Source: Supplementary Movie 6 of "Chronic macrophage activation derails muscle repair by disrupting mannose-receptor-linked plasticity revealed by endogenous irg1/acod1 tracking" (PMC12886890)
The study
The authors amputate part of the tail of 2-day-old zebrafish embryos, injuring skeletal muscle, and film immune cells in the living animal. They compare control siblings with mutants lacking nlrc3l, a NOD-like receptor gene; these mutants were already known to have activated macrophages without any immune challenge.

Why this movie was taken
It is the rendered, tracked version of a time-lapse of an nlrc3l mutant at about 24 h after amputation; a matching movie shows a control sibling. Green: irg1-KI:GFP, GFP inserted at the irg1/acod1 gene, used here to mark macrophages and their activation. Red: lyz:mCherry, neutrophils. Left panel: fluorescence with the surfaces of selected macrophages outlined by software. Right panel: the same surfaces and tracks alone. Track colour gives time, from blue (early) to red (late). Confocal stacks every 2 min, 3 µm steps, 108 µm depth, 40x objective. The printed clock runs from 0:00:00 to 0:59:59 (read as about 1 h of filming). Scale bar 50 µm. No label marks the cut edge.

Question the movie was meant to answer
How do individual macrophages move and what shapes do they take in the injured tail of this mutant?

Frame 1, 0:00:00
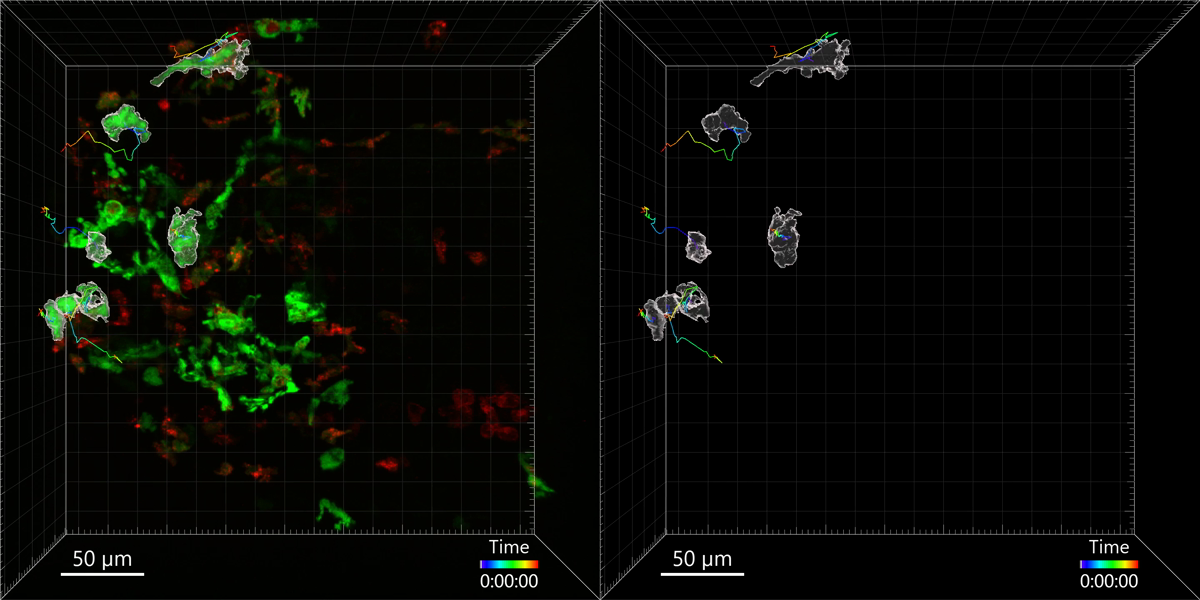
Macrophages and neutrophils share a muscle wound about a day after tail amputation. In wounded zebrafish generally, neutrophils arrive within hours, while macrophages accumulate, engulf debris and dying cells, and send signals that shape muscle repair. Macrophages crawl by actin-driven protrusion, so their shape hints at how they are engaging the tissue. Irg1/Acod1 makes itaconate and is induced in inflammatory macrophages. In nlrc3l mutants irg1 is already switched on without any injury (PMC9110401), so GFP here marks activated macrophages but does not show that the wound activated them.

At the start, irg1 reporter-positive macrophages are already abundant and crowded on the wound side of the field; the cut edge is unmarked here, but the unrendered film of the same animal marks it on that side. Many are broad and lobed, one outlined cell is crescent-shaped, and another extends a long process, while unoutlined GFP signal forms branched, vacuolated-looking networks. lyz-positive neutrophils lie among them and are sparser toward the trunk. One GFP ring encloses mCherry signal, possibly engulfed neutrophil material, but overlap in depth could look the same.

The tracks already display the coming hour: some macrophages will travel tens of micrometres with turns, whereas the central one will stay almost within its present footprint. Motility therefore differs between neighbours that all express the reporter.

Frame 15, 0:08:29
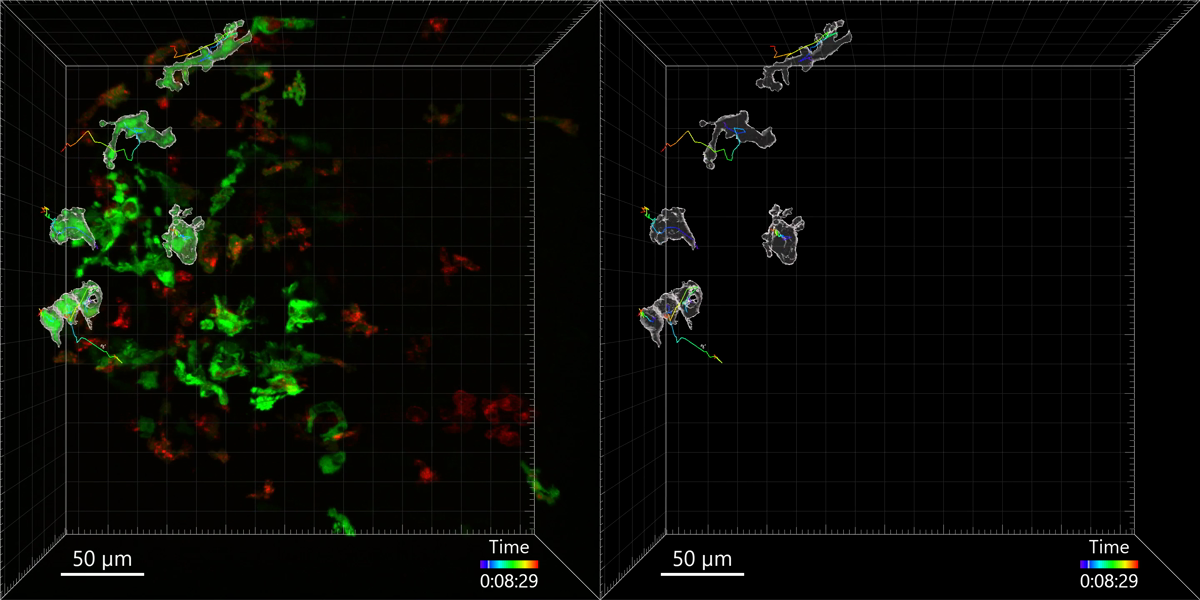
The outlined macrophages reshape within minutes, but reshaping and travel are only loosely coupled. The crescent-shaped cell sends out several arms, and by 8:29 one is a long, thin-necked process pointing along its future path while the body has hardly moved. This is probably actin-driven probing before the cell commits to a direction. The macrophage near the field's edge shifts about 15 µm toward the wound margin and spreads, leaving a tapered rear, as a crawling cell would; some of that gain may be outlining, because adjacent GFP was initially left outside its surface.

The central macrophage extends and withdraws short protrusions without leaving its place, so staying put does not mean inactivity. It may be held by adhesion or by material it is handling. The broad side lobe at 7:16 is gone by 8:29, either retracted or a briefly merged neighbour.

An unoutlined macrophage network may be taking up neutrophil material. Its first GFP ring around mCherry loosens by about 6 min, but a second round mCherry body beside it gains a thin GFP rim by about 4 min and a thick collar by 8:29. That order fits a macrophage wrapping a target, though overlap in depth is not yet excluded. Scattered neutrophils keep shifting, while a rounded mCherry-positive group away from the macrophages stays put.

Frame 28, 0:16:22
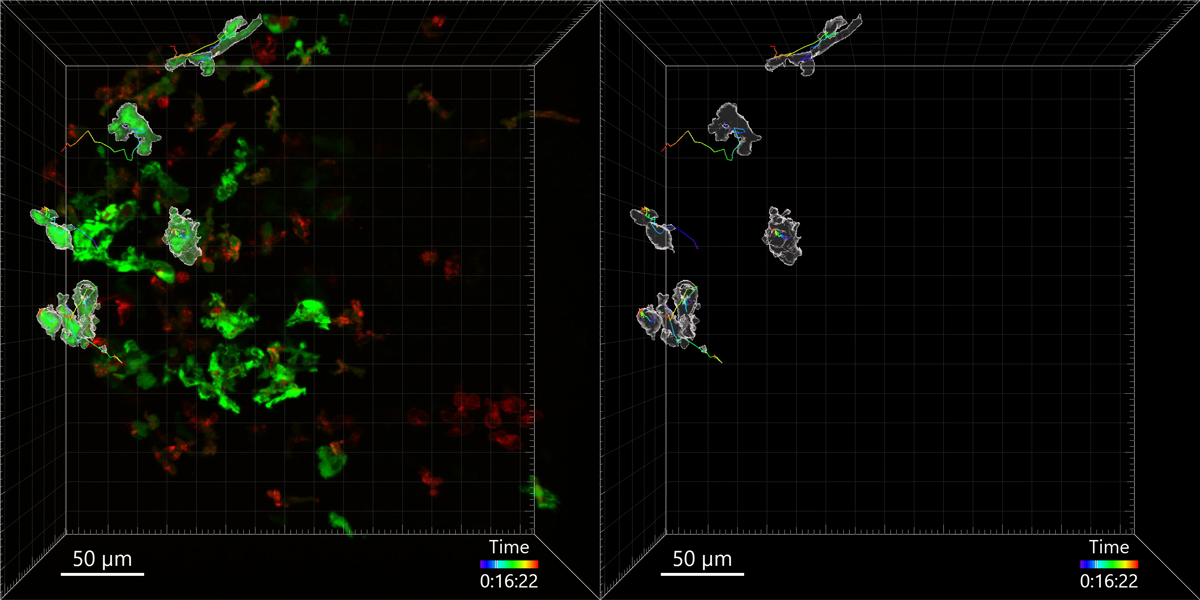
The crescent-shaped macrophage withdraws its long process between about 10:54 and 12:07, arches, and is compact by 16:22, its body still near where it began. The process noted at 8:29 was therefore a reversible probe, not the start of travel, unless its tip belonged to a GFP-positive neighbour.

The macrophage at the field's edge does progress. Its tapered rear is gone by 12:07, leaving a rounded body, and by 16:22 it has advanced roughly 10 µm as a narrow, waisted cell. Rear retraction followed by forward extension fits a crawling cycle, probably actomyosin contraction behind and actin assembly ahead; the waist may mean it is squeezing through a tight space.

Below it, three outlined macrophages touch, and the middle one sets off: its bright body slides about 13 µm past its two neighbours, which stay, and a gap opens above it while contact persists. Touching cells can thus still move independently. The central macrophage only remodels its edge.

The unoutlined network gathers from scattered GFP pieces into a broader, brighter mass, consistent with lobes moving together or into depth; this cannot be read as irg1 induction. It keeps the round mCherry body inside a GFP rim up to 16:22, although neutrophils nearby shift within minutes. Such a lasting association favours internalised material over chance overlap.

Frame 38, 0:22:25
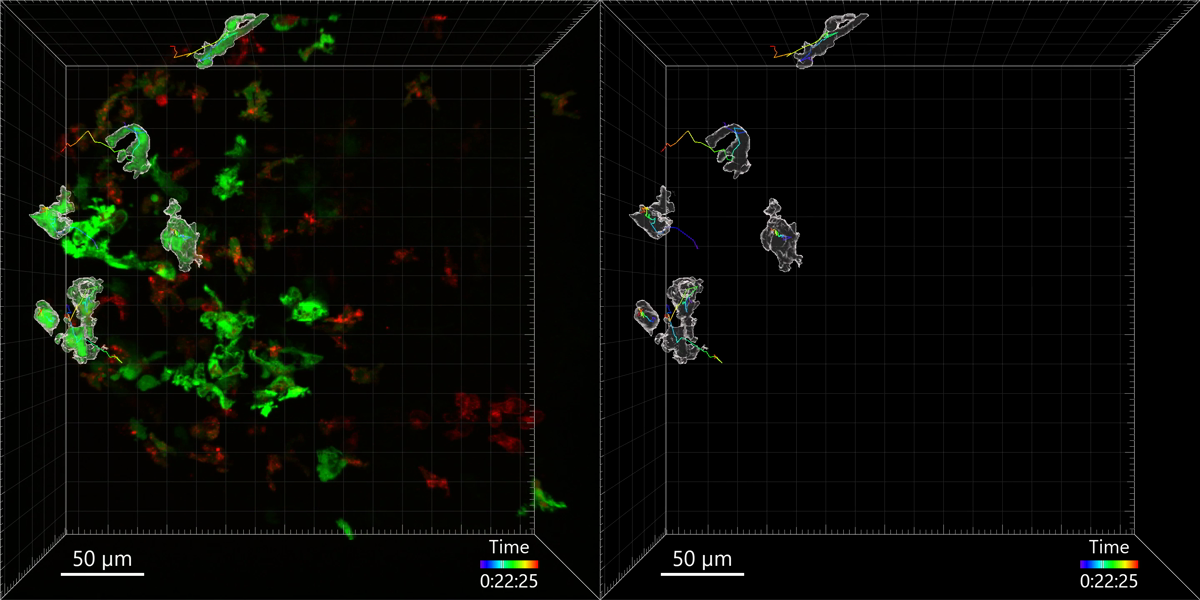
The crescent-shaped macrophage starts a second probe, this time with more of its body drawn in. From its compact arch at 16:22 it curls into a C, and by 20:36 it has pushed a broad arm toward its future path. By 22:25 it is a thin-limbed hook, so cytoplasm has probably moved into the limbs rather than into one fine process. The hook may be bending around something unlabelled, such as a muscle fibre or debris.

The field-edge macrophage pauses. Its waist disappears by about 18:11 and it becomes broad and angular with little net advance, as expected if it is probing between steps or has cleared a constriction. Below it, the small rounded macrophage now separates fully, so that contact was temporary. The cell that had been in the middle moves on about another 10 µm and now hangs below its taller neighbour, the two still joined in outline.

The uppermost outlined macrophage withdraws the process lying along its later route, and its tracked centre shifts away from the wound as its mass comes to lie toward the trunk; polarity here is reversible.

The central macrophage forks a protrusion at 20:36, then reduces it to one knob by 22:25, still without travelling. In the neighbouring network the rimmed mCherry body remains a discrete rounded compartment, as expected of a large phagosome, though the label marks no membrane.

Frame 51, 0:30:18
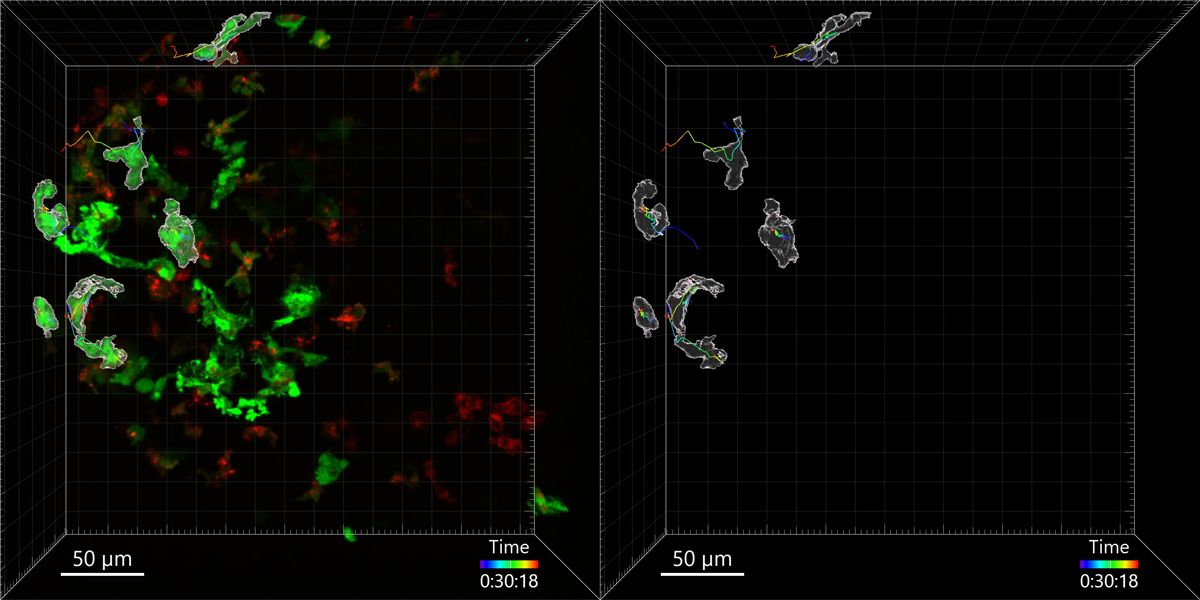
The crescent-shaped macrophage turns its second probe into a real, though still small, displacement. By 26:40 its hook has opened into a Y, with the body beyond the old arch and only a thin limb left behind. That limb stretches into a tail at 29:05 and is shorter by 30:18. This looks like a crawling cell whose rear releases late, probably pulled in by actomyosin contraction, while two broad arms still compete ahead.

A faster move happens below it. The lower of two touching macrophages crawls about 20 µm away from the wound margin, led by a process it put out around 24 min, while its upper partner sends an arm the same way from its far end. Their joined outlines become a thin arc spanning about 50 µm. Two tracks start from separate bodies in this group, so the arc is probably two cells still in contact rather than one stretched cell; its curve may follow unlabelled tissue. The small macrophage beside them narrows to a spindle without travelling.

The field-edge macrophage compacts, then curls into a C with little net advance. The central one briefly extends, then shortens, a lower protrusion. The uppermost cell's distant extension at 29:05 is gone by 30:18, so it may be a neighbour briefly included in its surface.

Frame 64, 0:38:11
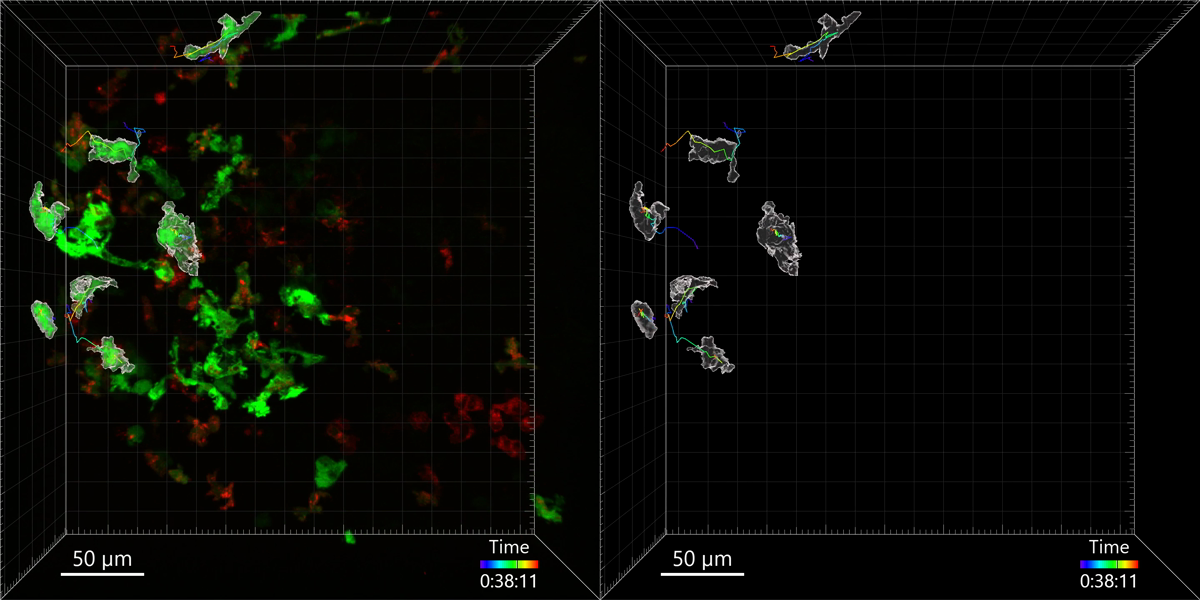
The crescent-shaped macrophage now resolves the competition between its two arms. Both are still present at 32:43, and the lower one even lengthens. The arm toward the wound margin then broadens, the lower arm thins, and by 38:11 the old upper tail has been withdrawn and the body lies along its displayed path. Probably one actin-rich front has come to dominate while contractility pulls in the rear, turning repeated probing into directed travel.

The long arc comes apart between 31:31 and 32:43 into its two macrophages, which stay separate. The break is fast enough to be release of a thin contact, although a dim bridge could fall outside the surfaces. The lower cell, its run over, then mainly reshapes.

The uppermost macrophage pushes a narrow front back toward the wound. The central one sends a lower protrusion toward neutrophil mCherry signal without relocating; contact or uptake cannot be established. In the neighbouring network the rimmed mCherry body is still held, about half an hour after it was first collared. That network's 50 µm process also persists, so some extensions last far longer than the probes.

An elongated cell carrying both mCherry and GFP enters from the trunk side by about 32 min and heads toward the wound. Its speed, several micrometres per minute, is far above that of the outlined macrophages and fits a neutrophil.

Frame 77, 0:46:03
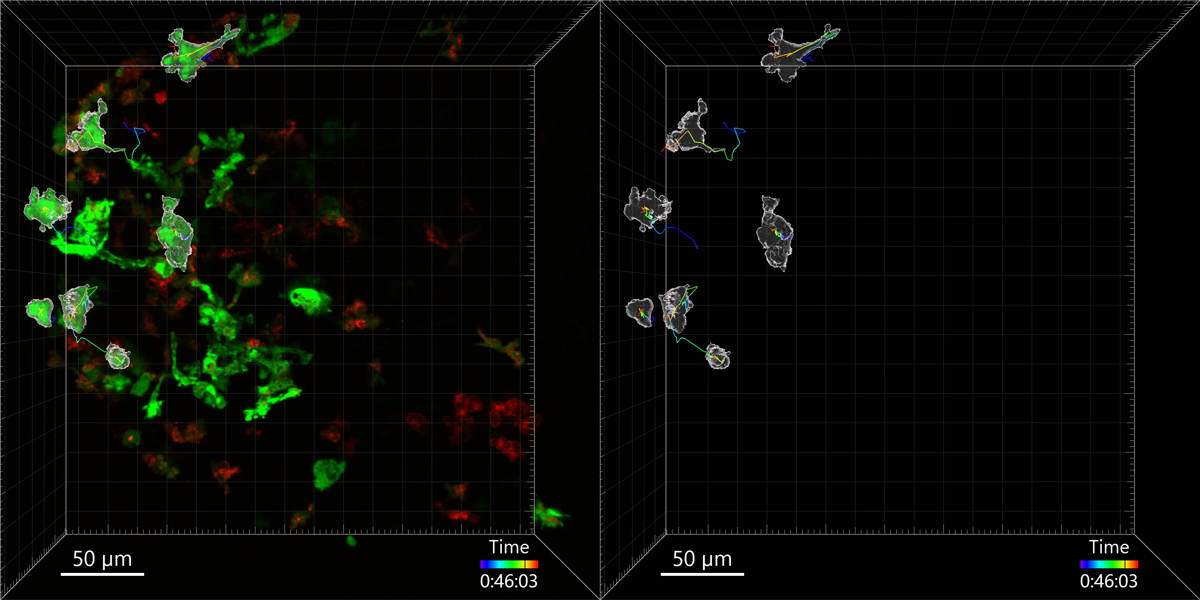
The crescent-shaped macrophage completes another crawling step, so its earlier choice of front now yields sustained travel toward the wound margin. Its lower tail is withdrawn by 42:25, leaving a compact wedge. It then broadens into a triangle with a thin trailing limb, and by 46:03 the body has moved roughly 20 µm along its path since 38:11, its quickest stretch so far. The uppermost macrophage advances similarly, its narrow front swelling into a broad, lobed body behind which only a thin limb remains, as if cytoplasm has flowed into the leading process.

Other macrophages move less. The field-edge cell trades its long upper process for short protrusions all around, suggesting that no single front dominates. Of the two cells freed from the arc, the upper straightens, shortens into a wedge and shifts about 10 µm back toward the small macrophage, while the lower withdraws its arms and rounds up. Rounding alone does not indicate death, and its GFP persists. The central cell shortens its lower protrusion near the neutrophil signal, with no clear sign of uptake.

The double-labelled cell that came in from the trunk stops its advance around 42 min and turns over on the spot, short of the macrophage crowd.

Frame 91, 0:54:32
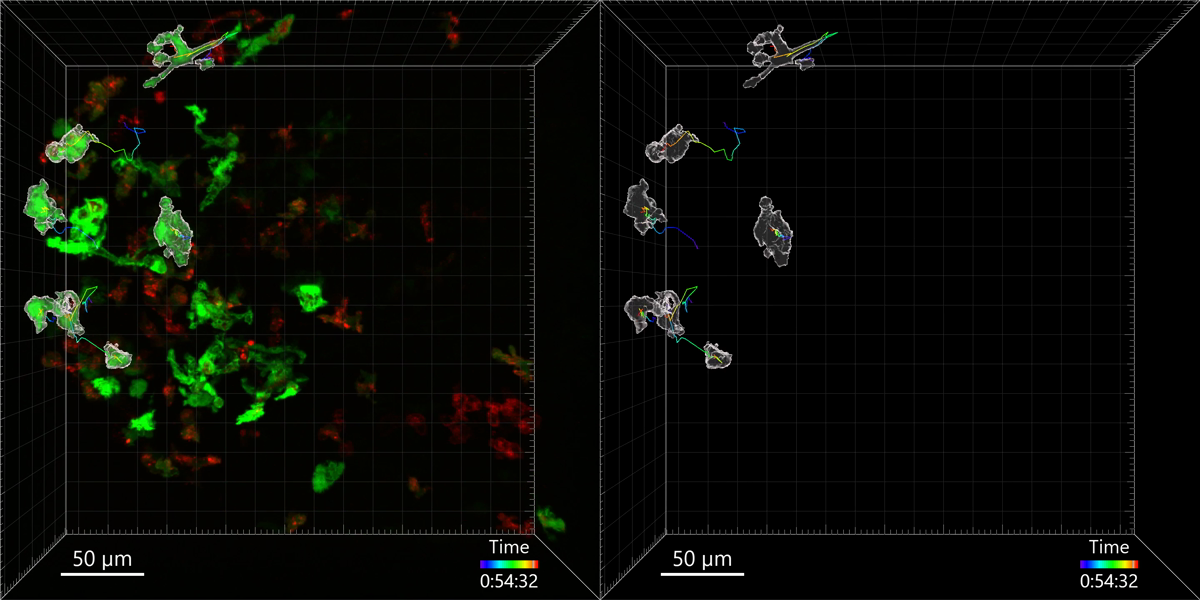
The crescent-shaped macrophage shows the rear-release part of its crawling cycle clearly. It pushes out a short upper arm by 49:05 while its thin trailing limb stays extended through 51:31. The limb is then gone by 53:20, leaving a wedge that rounds into a two-lobed body about 10 µm farther along the path by 54:32. Probably the rear adhesion let go and contractility pulled the cell together. The uppermost macrophage does the opposite, spreading its broad body into several narrow arms while its centre shifts only slightly, perhaps because it is feeling its way around unlabelled tissue.

The small macrophage and its neighbour, apart since about 22:25, touch again by 53:20. The neighbour is the cell that has been drifting back since the arc broke, and the small one, which has barely moved, arches against it. Contacts here therefore form and break repeatedly as cells come and go. Fusion or transfer of material cannot be inferred. The central macrophage extends and withdraws two side lobes without relocating. The rounded lower cell becomes a wedge, which argues against it having been dying.

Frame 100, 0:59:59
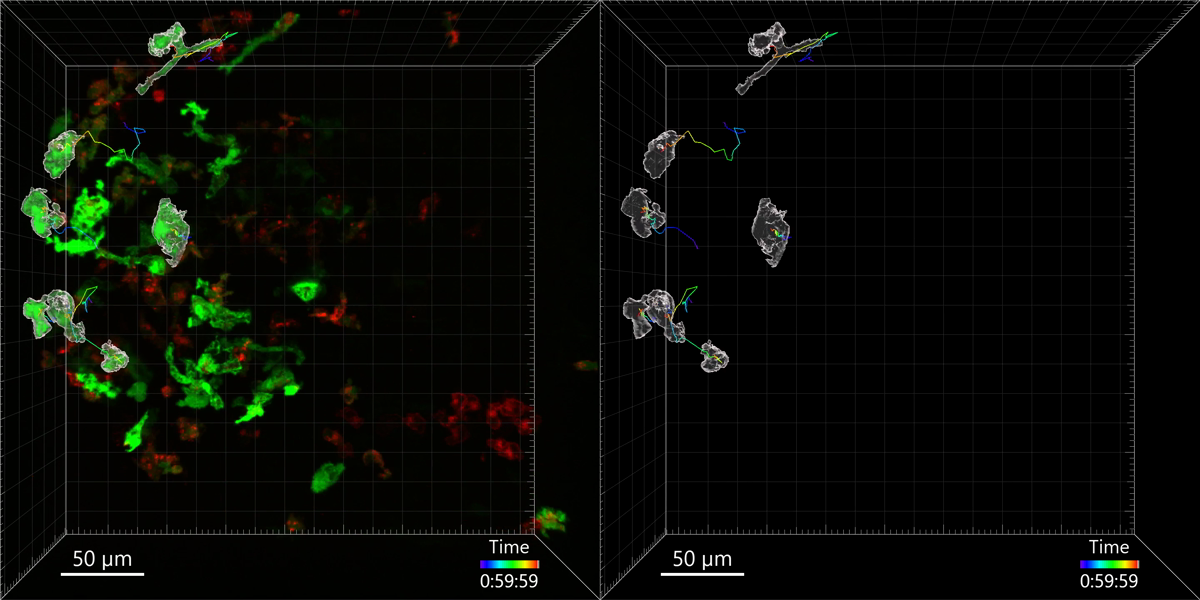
The crescent-shaped macrophage finishes the hour still crawling. Its two lobes merge into a compact body by 56:22, a rear taper shows at 58:11, and by 59:59 it is an oval nearly 10 µm farther along, roughly 40 µm from its start. The uppermost macrophage resolves its several arms into one rounded lobe and a long straight limb. That limb may be following unlabelled muscle fibres or matrix.

Others stay active in place. The central macrophage raises a side spike around 56:22 and loses it by 58:11. The small macrophage and its neighbour remain in contact, and a lower limb extends from the neighbour toward the cell below without clearly reaching it.

By contrast, the elongated cell with mixed mCherry and GFP signal glides back toward the trunk, about 45 µm in five and a half minutes. It came in on that side around 32 min and lingered for some ten minutes, so it has reversed course and is leaving, away from the wound. In other larval wounds neutrophils often leave by such reverse migration (PMC7604347). Its speed fits a neutrophil, though lyz reporters can also label some macrophages (PMC1877083).

Across the hour, these reporter-positive macrophages probe constantly, but only three of the seven outlined end about 40 µm from their start; the central and small ones end within about 10 µm.

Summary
About a day after amputation, irg1 reporter-positive macrophages crowd the wound side of the injured tail muscle among lyz-positive neutrophils. Macrophages there typically clear debris and signal to regenerating muscle. They crawl by pushing actin-driven protrusions forward and contracting the rear, though actin and debris are unlabelled here.

The outlined macrophages reshaped constantly, but travel was intermittent. The field-edge cell moved early toward the wound margin, about 25 µm by 16:22, then mostly remodelled with slow drift. The crescent-shaped cell withdrew its first long process by about 12:07, probed again, and began moving by 30:18. One front prevailed by 38:11, its rear limb released around 53:20, and it finished roughly 40 µm from its start, at the wound side. A lower cell went the other way, about 40 µm from its start, mostly between about 10 and 35 min; the arc it formed with its partner broke between 31:31 and 32:43. The partner then drifted back and touched the small cell again. The uppermost cell's tracked centre shifted away from the wound, then reversed. The central cell extended and withdrew protrusions for an hour, shifting less than about 10 µm. An unoutlined macrophage network held a round mCherry body inside a GFP rim for over half an hour, which looks like engulfment but is not proven.

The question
Individual macrophages in this mutant move in different ways: some crawl in steps with turns and pauses, whereas others stay local while probing. Each cell passes through several shapes, including crescents, Ys, wedges, thin-limbed forms and rounded bodies, so no single shape defines it. The crescent-shaped cell shows stepwise travel at 0:00:00, 30:18, 46:03 and 59:59; the central cell shows activity without travel in the same frames.

The authors' surface coding puts all outlined cells in one class, the motile one. Their matching control film has three: motile cells that end roughly 20 to 65 µm from their starts, and rounded and column-like cells, most of which stay within about 10 µm. The tracked mutant cells form no such block of stationary column-like cells, yet they are not visibly more motile than the control's motile class, and some hardly travel. The movie answers the descriptive question clearly for seven selected cells, but only partly for the population, because most GFP-positive cells are not outlined. One animal of each kind cannot settle what losing nlrc3l changes.

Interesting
First, a rounded mCherry-positive cluster stays put for the hour while other neutrophils shift, and it carries the least GFP of the mCherry-positive cells. These could be resident myeloid cells in the caudal blood-forming tissue, a known source of wound neutrophils (PMC7604347), or non-neutrophil cells. The immobility is clear, the identity uncertain. Vessel and second neutrophil reporters would help.

Second, many scattered cells carry both mCherry and GFP. One comes in from the trunk at about 32 min, lingers, and leaves at about 45 µm in five and a half minutes. It is well clear of the macrophages, and the cluster's low GFP argues against simple bleed-through of mCherry. Neutrophils might express irg1 in this mutant or carry acquired material, or a lyz reporter may mark some macrophages (PMC1877083). My confidence in real double labelling is moderate. Single optical sections and irg1 in situ on sorted neutrophils could test it.

Third, a GFP-rimmed mCherry body, first collared by 8:29, stays with one unoutlined macrophage network while neutrophils around it come and go. If it is a phagosome, some engulfment continues in a mutant whose tracked cells are all of the motile class. The persistence is clear, the internalisation likely but unproven in a projection. Orthogonal sections with a membrane or acid-compartment marker would decide.

